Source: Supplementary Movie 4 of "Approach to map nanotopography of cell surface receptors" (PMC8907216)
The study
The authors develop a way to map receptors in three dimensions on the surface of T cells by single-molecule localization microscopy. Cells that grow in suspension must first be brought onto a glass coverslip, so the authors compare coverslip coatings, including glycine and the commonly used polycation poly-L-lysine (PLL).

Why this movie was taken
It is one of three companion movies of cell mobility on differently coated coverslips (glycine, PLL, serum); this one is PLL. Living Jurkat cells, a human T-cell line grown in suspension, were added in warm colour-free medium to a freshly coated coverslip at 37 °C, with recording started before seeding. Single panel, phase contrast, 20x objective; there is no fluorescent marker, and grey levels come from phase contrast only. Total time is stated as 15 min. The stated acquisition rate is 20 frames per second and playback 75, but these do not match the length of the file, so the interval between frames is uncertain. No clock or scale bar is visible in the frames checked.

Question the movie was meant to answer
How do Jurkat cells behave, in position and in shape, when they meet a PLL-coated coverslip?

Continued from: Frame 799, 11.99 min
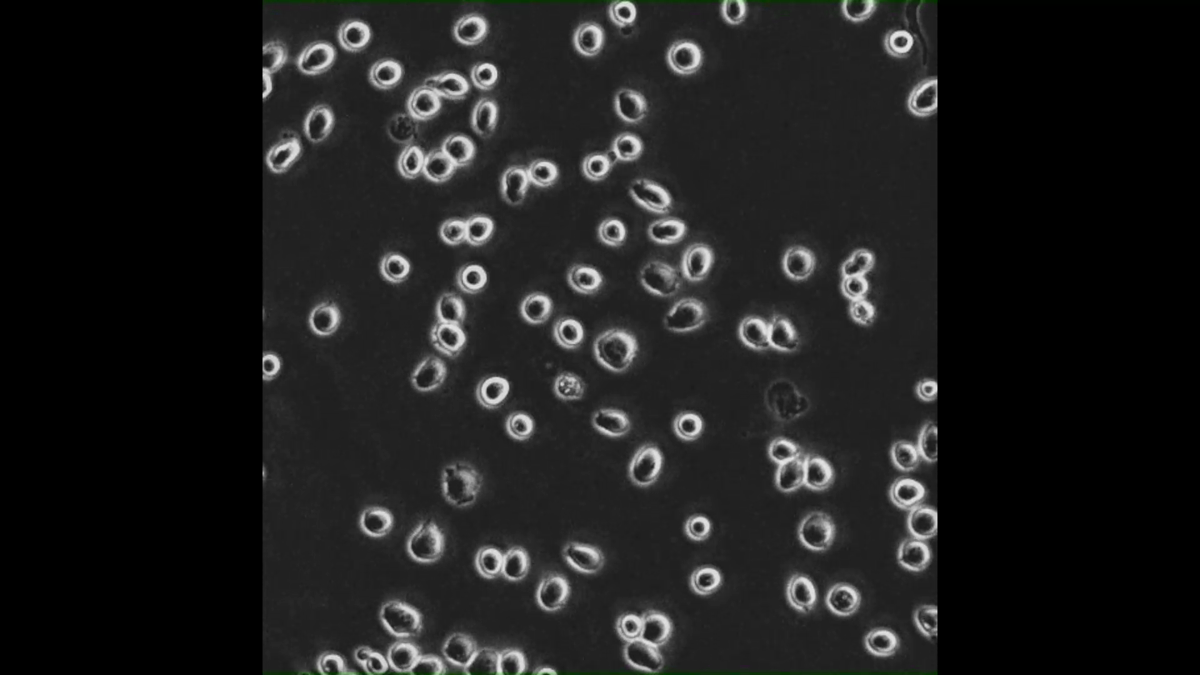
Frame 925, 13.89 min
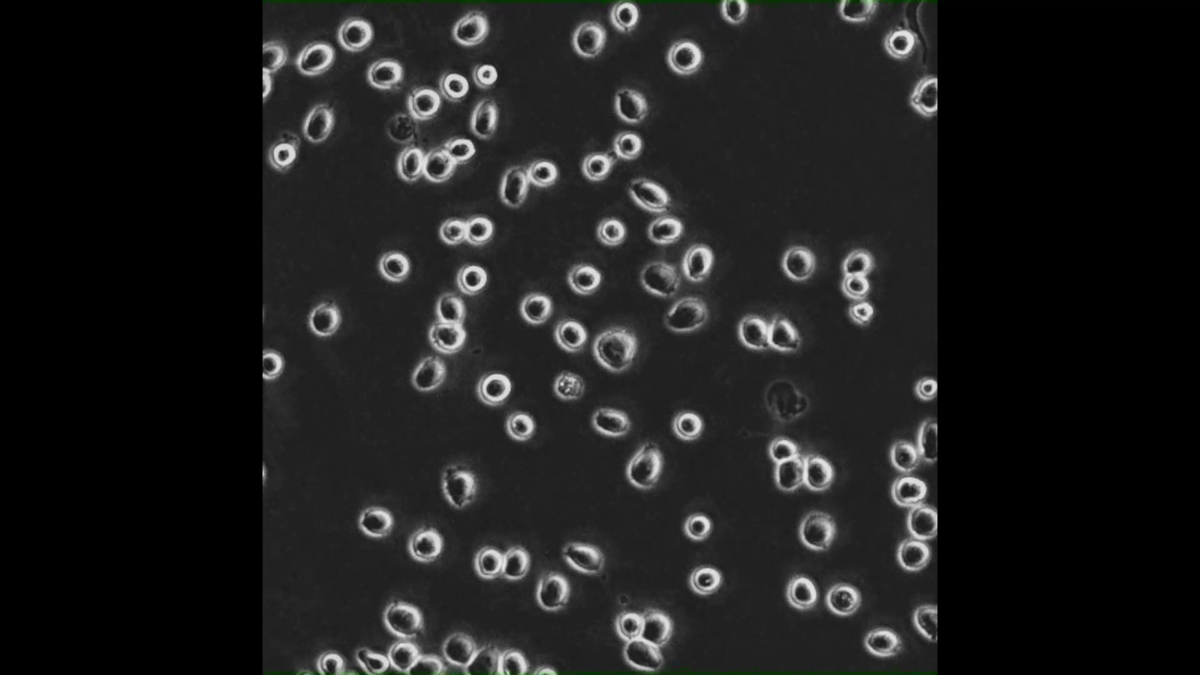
Jurkat cells are now mostly contracting and rounding up in place, and I see no new capture on PLL. Near the left edge, the capped, elongated cell pulls into a compact body within about 20 seconds and later becomes small and bright, leaving a pale margin that persists beside it. In the upper-left group, a cell with a pale tail draws the tail in over about a minute and becomes a tight oval, while the round cell above it shrinks to a small, bright disc. One in the trio below shrinks to an angular body. Rising cortical tension gathering cytoplasm upward would fit, as would losing part of the PLL contact. The topmost knob, the lobes of the right-hand column and the peak of a lower-left cell also retract, though the cell below centre lengthens and sharpens a point.

The broad, ragged cell at lower left narrows and regains its halo. My suggestion that it was leaking and swelling now looks less likely; reversible flattening or a change in cell volume fits better. The other broad cells barely change, so widespread spreading remains absent.

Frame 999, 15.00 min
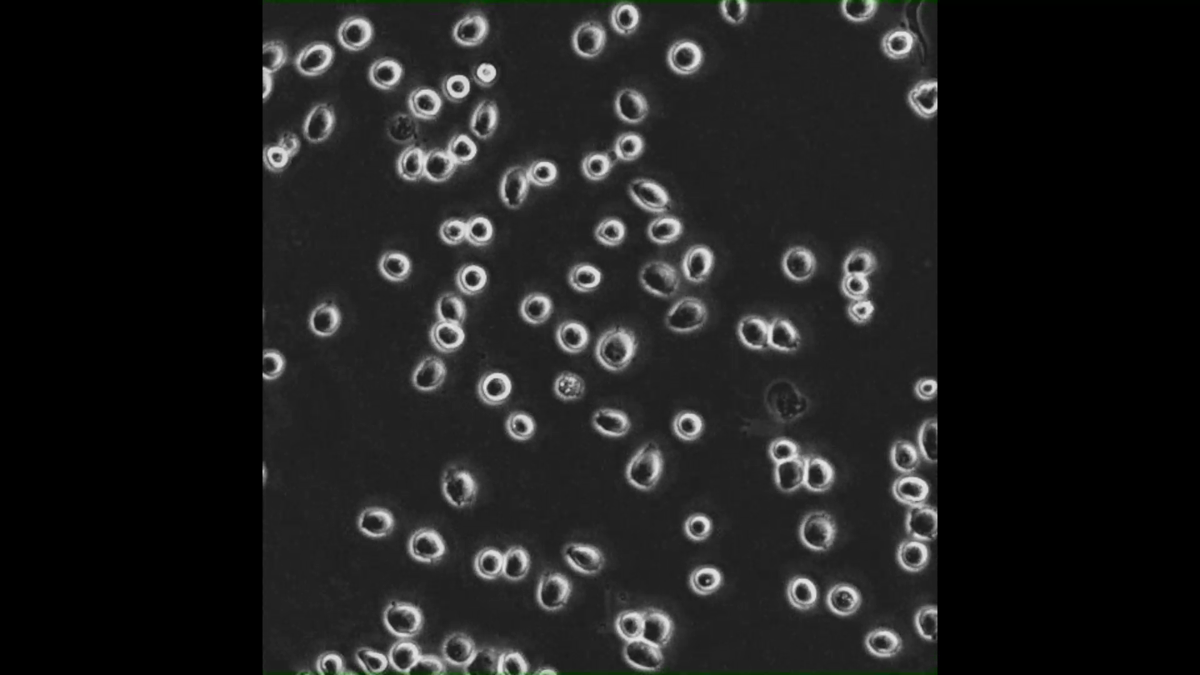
PLL holds the Jurkat cells at almost fixed positions to the end, but it leaves their cortex free to contract. Near the left edge, the compact body pulls off its pale margin over about half a minute, then holds beside it, joined or touching. The margin remains as a grainy lobe, probably membrane and some cytoplasm still gripped by PLL while contraction draws the rest of the cell away. This is local slippage, not crawling.

Elsewhere the angular cell in the upper-left trio rounds up, and the lower cell of the left-hand column smooths into a tighter oval. The small bright disc above the trio ends with its dark interior brightened again, as it has been before, so it is probably rising and settling on a small contact rather than steadily detaching. The large round cell near the centre regains contrast, so its thinning also looks reversible.

I see no new capture, although faint debris still drifts across the field, so the flow has not stopped; there is simply little left to catch. There is no population-wide spreading. In this movie PLL stops travel without preserving shape. The companion serum movie also shows lobed cells that later round up while they keep moving, so remodelling of this kind does not require PLL.

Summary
Jurkat cells sink through residual flow, and those reaching the PLL-coated glass brake gradually and stay. Known electrostatics suggest that positive PLL amines grip the negatively charged cell surface (PMC8322097), with slower fluid near the glass helping. Times assume the stated 15 min duration.

From 0 to about 1.5 min, drifting cells come into focus and stop, often after sliding over neighbours that do not move. Capture continues until about 6 min, by which time the number of held cells in view has risen about threefold; I saw no new arrivals afterwards, although some flow persists. Early captured cells are mostly compact, some already irregular. From about 2 min, many elongate, grow lobes or round up where they sit. Clearly elongated shapes rise from roughly one in eight isolated cells at 0.9 min to about one in three at 5 to 6 min. Cortical contraction and blebbing probably drive this, though rolling onto new PLL contacts could contribute.

From about 8 min, lobe retraction predominates, and by 15 min most cells are smooth and round or oval. A few broaden and lose phase contrast, sometimes reversibly.

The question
The movie answers the position part clearly. On PLL, Jurkat cells stop within a short distance of landing and do not crawl: cells followed from 2.6 min to the end shift by a median of about a sixth of their diameter. In the companion movies, cells on glycine are held about as well, while cells on serum move by around three diameters over the same time, so the coating, not lack of flow, explains the arrest.

It answers the shape part partly. Shape is not frozen: compact cells at 0.93 min give way to many lobed forms at 6.31 min, then to rounder outlines at 15.00 min. PLL is not needed for this sequence, because lobed and elongated cells also appear early on serum and glycine and later disappear. The coatings differ more in what follows: on glycine many cells broaden and lose their halos, on serum they become round, and on PLL only a few broaden. This compares one movie per coating. Phase contrast cannot show the contact area or fine membrane topography.

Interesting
1. Lobes become common, then mostly disappear while cells stay anchored, and something similar happens on all three coatings. Recovery from handling and warming could explain the shared part, with anchorage perhaps prolonging it: elongated cells are already uncommon on serum by about 5 min, when they peak on PLL. Some lobes lie within the cell's earlier outline and persist for minutes, longer than ordinary blebs, as if contraction left gripped membrane behind. I am confident of the trend, not its cause. Aligning outlines to each cell's landing time, imaging labelled actin and myosin, and inhibiting myosin or ROCK would test it.

2. Cells often slide off attached neighbours and then hold nearby, apparently on the glass, though some do stop and stay against a neighbour. Cell-cell adhesion may usually be too weak to resist flow, while PLL contact is not. I am fairly confident of the sliding, less so of the mechanism. Controlled flow, with side-view imaging and sialidase-treated cells, would test it.

3. A few cells thin or dim, and one at lower left narrows again (8.21 to 13.89 min), while separate weak-halo bodies persist to the end. The first could be reversible flattening or volume change. The weak-halo bodies have different origins: one drifted in already dim and was held, perhaps a damaged cell, whereas the dark one at upper left swelled out of an attached cell at about 2 min and was never retracted. TIRF or interference-reflection imaging of contact, volume measurement and a viability dye would separate them.

